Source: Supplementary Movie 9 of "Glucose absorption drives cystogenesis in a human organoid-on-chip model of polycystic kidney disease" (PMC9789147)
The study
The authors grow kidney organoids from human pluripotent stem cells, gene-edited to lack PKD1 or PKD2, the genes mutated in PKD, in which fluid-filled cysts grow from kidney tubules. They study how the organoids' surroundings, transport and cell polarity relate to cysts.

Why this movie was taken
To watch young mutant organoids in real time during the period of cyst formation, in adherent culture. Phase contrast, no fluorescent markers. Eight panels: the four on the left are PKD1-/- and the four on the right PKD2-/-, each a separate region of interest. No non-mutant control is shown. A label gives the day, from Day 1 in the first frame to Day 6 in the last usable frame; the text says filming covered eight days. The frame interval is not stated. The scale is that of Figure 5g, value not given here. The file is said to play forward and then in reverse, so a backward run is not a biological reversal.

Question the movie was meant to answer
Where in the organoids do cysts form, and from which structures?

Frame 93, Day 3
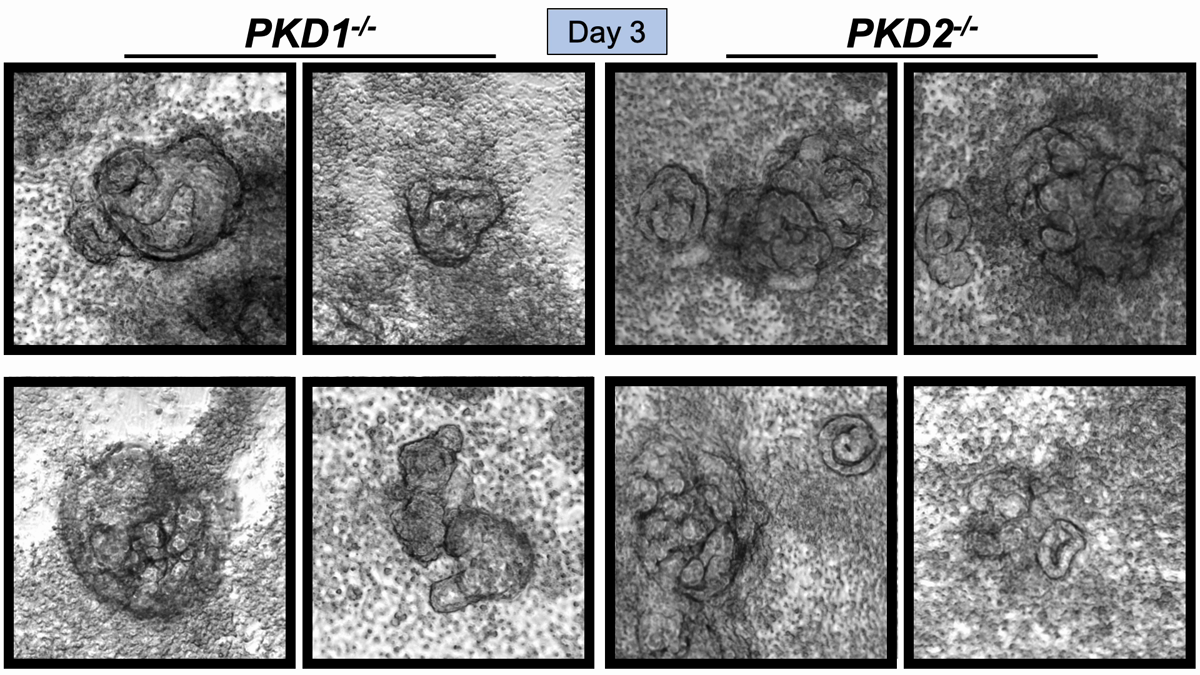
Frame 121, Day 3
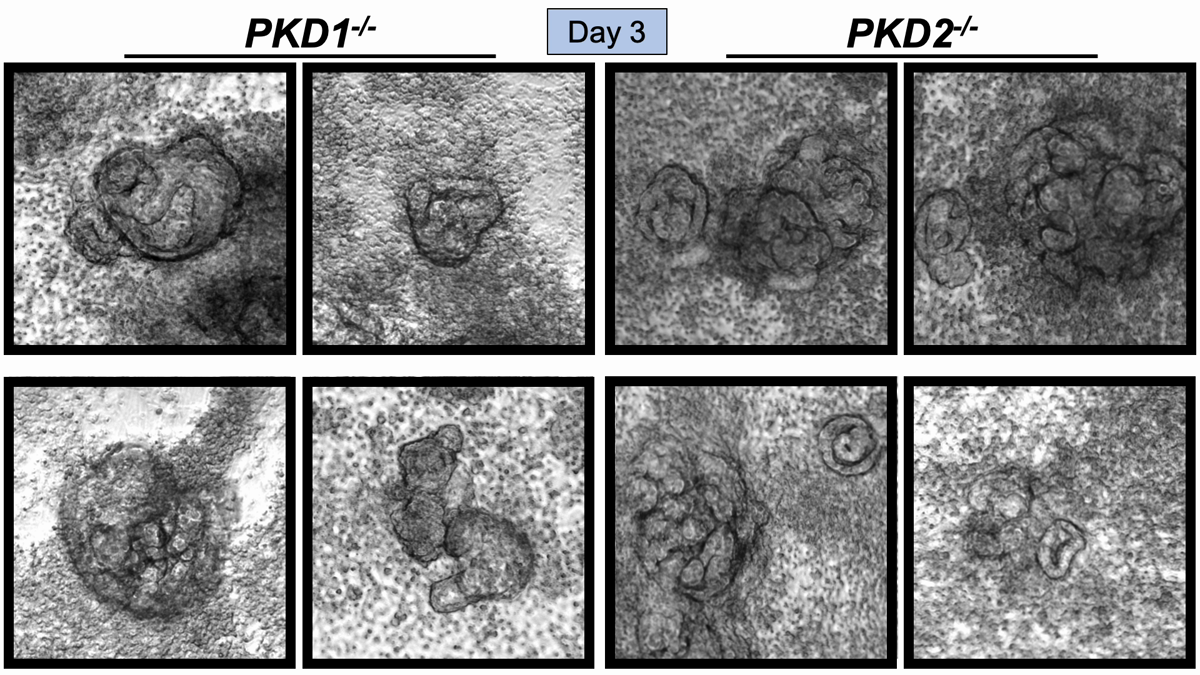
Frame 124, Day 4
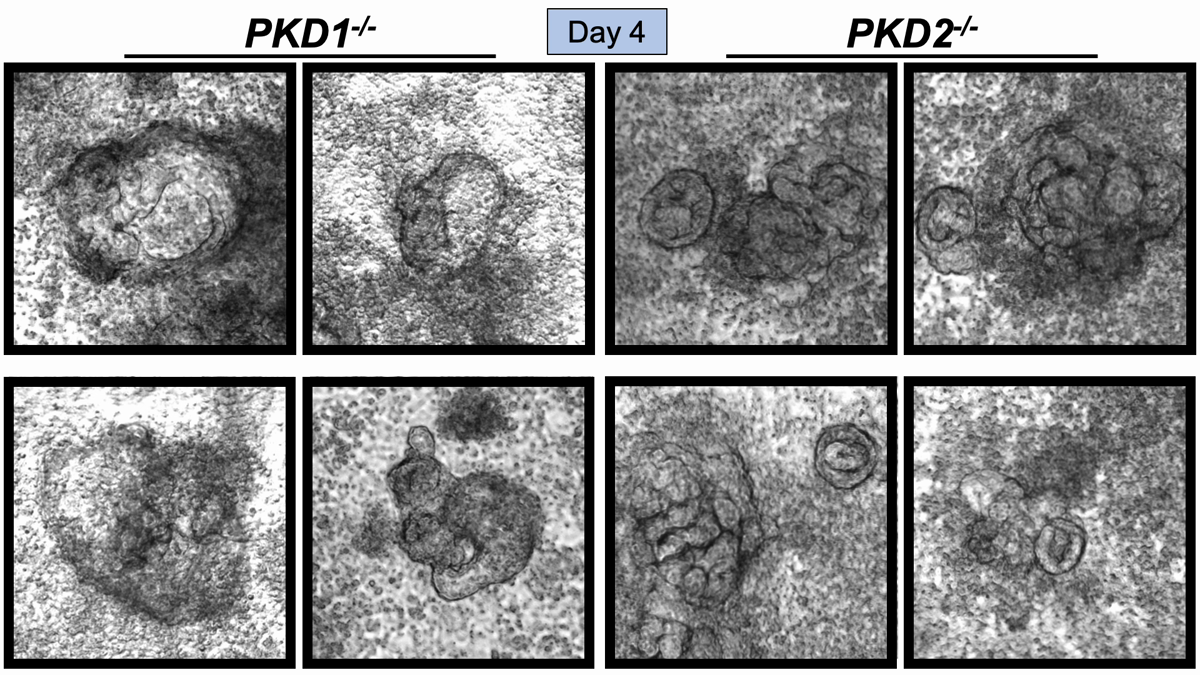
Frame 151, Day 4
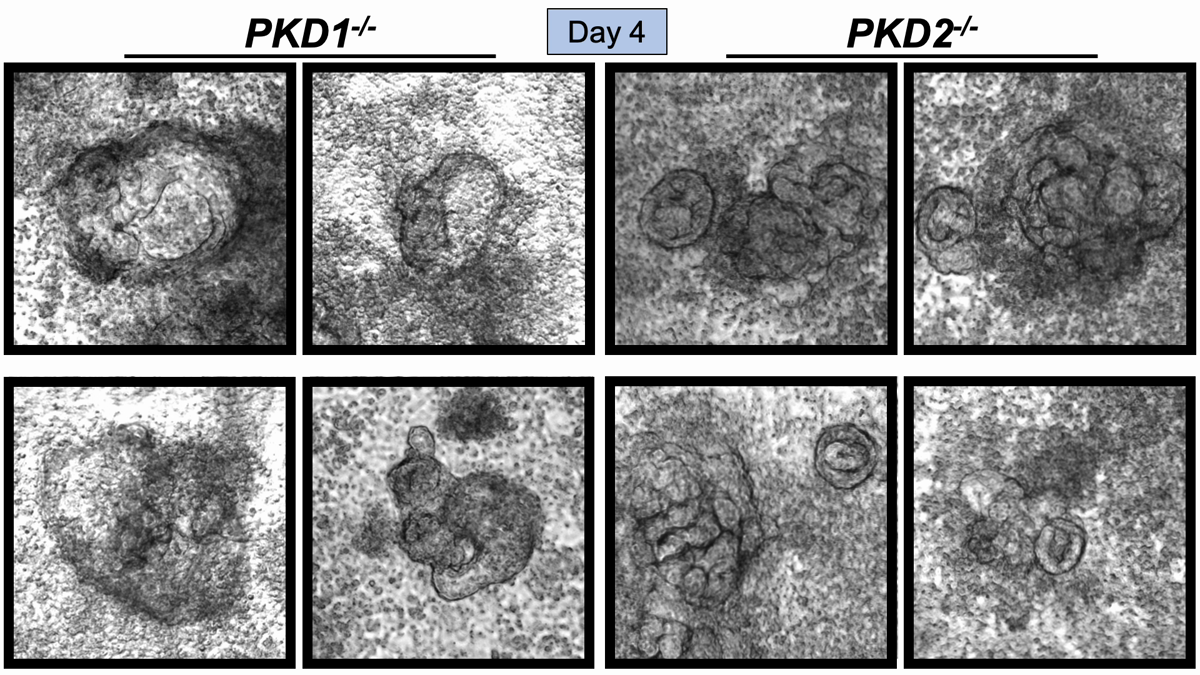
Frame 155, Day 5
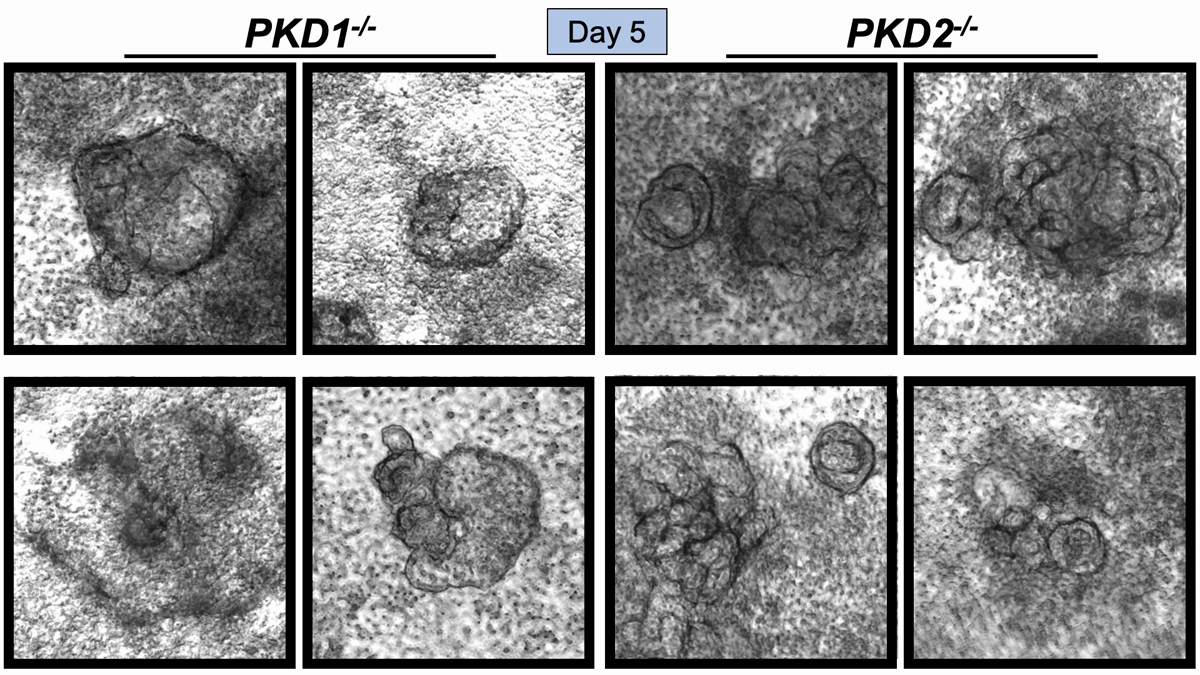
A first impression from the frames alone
A nested wall-around-inner-body stage comes before clearing in PKD2-/- cysts. Seen: on Days 3 to 5 each PKD2-/- region contains a small ring with a second contour or body inside it. The isolated ring has only a slit or fold left on Day 6 and is clear by Day 8, and the ring beside a coil loses its inner lines by Day 8. The PKD1-/- clear compartments appear without this bull's-eye form. Inference: the cyst may start as a capsule lifting off an inner cell mass, as in fluid filling the space around a podocyte cluster, or as a curled tubule that unrolls. The two readings give different answers to which structure forms cysts. Only four rings are seen, and segments are unmarked.

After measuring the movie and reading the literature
Young kidney cysts swell around a folded tubule
Before turning clear, some young mutant kidney cysts look like a ring with another structure inside (measured firmly in one ring of four, seen by eye in all four); the source paper already shows this and reads it as an outer cell layer ballooning around folded-in tubules.

Kidney organoids lacking PKD1 or PKD2 grow cysts. The first reader saw that in PKD2 mutants a ring with something inside precedes a clear cyst, and asked whether the inner object is a podocyte cluster or a curled tubule.

What counts against the finding: a closed inner contour beat background in only 4 of 12 PKD2-/- ring-days on Days 3-5, three of them from one ring. Nested form then clearing is seen by eye in 2 of 4 rings; bottom right still has an inner body on Day 7 and top right is not clean on Day 8. A further PKD2-/- organoid in Supplementary Fig. 7 keeps its inner body to d26. The decisive test, stained sections of these rings, cannot be run.

What is seen: the movie is eight daily stills and their reversal. All 4 PKD2-/- regions have a walled structure with internal lines on Days 3-5. The isolated ring is the firm case. Its inner contour passes on Days 3-6 (z 4.2 to 5.9) and is gone on Days 7-8 while the outer wall is still found. Its outer diameter goes from 61-64 to 80 and about 105 px; the inner body does not grow, and the gap widens from 14 to 25 px. The two rings beside coils contain folds rather than concentric bodies.

The contrast with PKD1 is not upheld: PKD1-/- regions show folds within expanding walls and a nested structure in Supplementary Fig. 7b. But the contour test passed in only 1 of 4 PKD1-/- ring-days, marginally, so equal frequency is not shown. Two PKD1-/- Day 6 panels are repeated images.

The paper already gives the answer. It states that tubular structures stay visible inside expanding cysts, citing this movie, and arrows the inner line of the top-left ring. Stained young cysts show an outer layer with infolded tubules, and control organoids have the same layout: nesting is ordinary organoid architecture. Podocytes lie at the outer edge of the stained cyst.

The best explanation is an outer epithelium ballooning around an infolded tubule (about 75%). A thick-walled vesicle (about 15%) is weakened for the isolated ring, whose gap widens rather than thins, but stays open for bottom right. A podocyte capsule is possible but unsupported (about 5%). The cell identity and the mechanism are inferred, not tested here. The finding is in the source paper and of low remaining interest.

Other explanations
1. Thick-walled vesicle or tubule end, the two contours being the outer and lumen faces of one cell layer that later thins. About 15%. For: early gap steady at 13-14 px, roughly 10 µm; dark centre on Day 3. Against: in the isolated ring the gap widens to 25 px on Day 6 with the inner contour still strong, whereas a stretched wall should thin; top-left and top-right interiors are folded. Stays open for bottom right (gap 19 falling to 12 px over Days 3-6).
2. Capsule lifting off a podocyte cluster. About 5%. For: shape, and the widening gap fits it as well. Against: in Fig. 5e the podocyte cluster lies at the outer edge, continuous with the peripheral epithelium. No marker here.
3. Focus, projection or debris. About 5%. Focus varies between days and may explain part of the clearing, but the isolated ring's inner contour passes on four successive days.
Genotype question, separate from the above: a PKD2-only stage is not supported, since nested forms are seen in PKD1-/- (measured only marginally, 1 of 4) and in stained control organoids. A lower frequency in PKD1-/- cannot be excluded.

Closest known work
PMC9789147 (source, opened): nearest; the same organoids, images and observation, with stained sections supporting an infolded tubule. Left as new: only the sizes and day-by-day loss of the inner contour in one ring. PMC4620584 (opened, cyst passages): PKD1-/- or PKD2-/- organoids form cysts from tubules; nested rings not described in the passages read. PMC13137809 (opened, selected passages): distal-nephron cysts in a recessive PKD organoid model; no nested-ring sequence in those passages. PMC7954811 (search abstract only, not opened): flattened epithelium in dilated proximal tubules of Camsap3 mutant mice; bears on rival 1.

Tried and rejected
First contour trace: loose path, background including the coil; only some inner contours passed and some late traces ran into the panel border, so its Day 6-7 sizes for top left and bottom left are discarded. Second: stricter, but top right was cut by the border, PKD1-/- Day 2 centres were off, and bottom-left Day 8 missed even the outer wall (z 0.4). Third: recentred, border masked, coarser filter for blurred walls; this replaces those cases. Top-right Day 6 still failed on the outer wall (z 0.6), so its inner result is uninformative. Top-left Days 3 and 5 have weak outer traces, so their inner negatives are weak. The test favours closed, near-circular contours and would miss folds. Duplicate search found repeats only in PKD1-/-. Search for outward-facing kidney organoid epithelium found no closer paper.

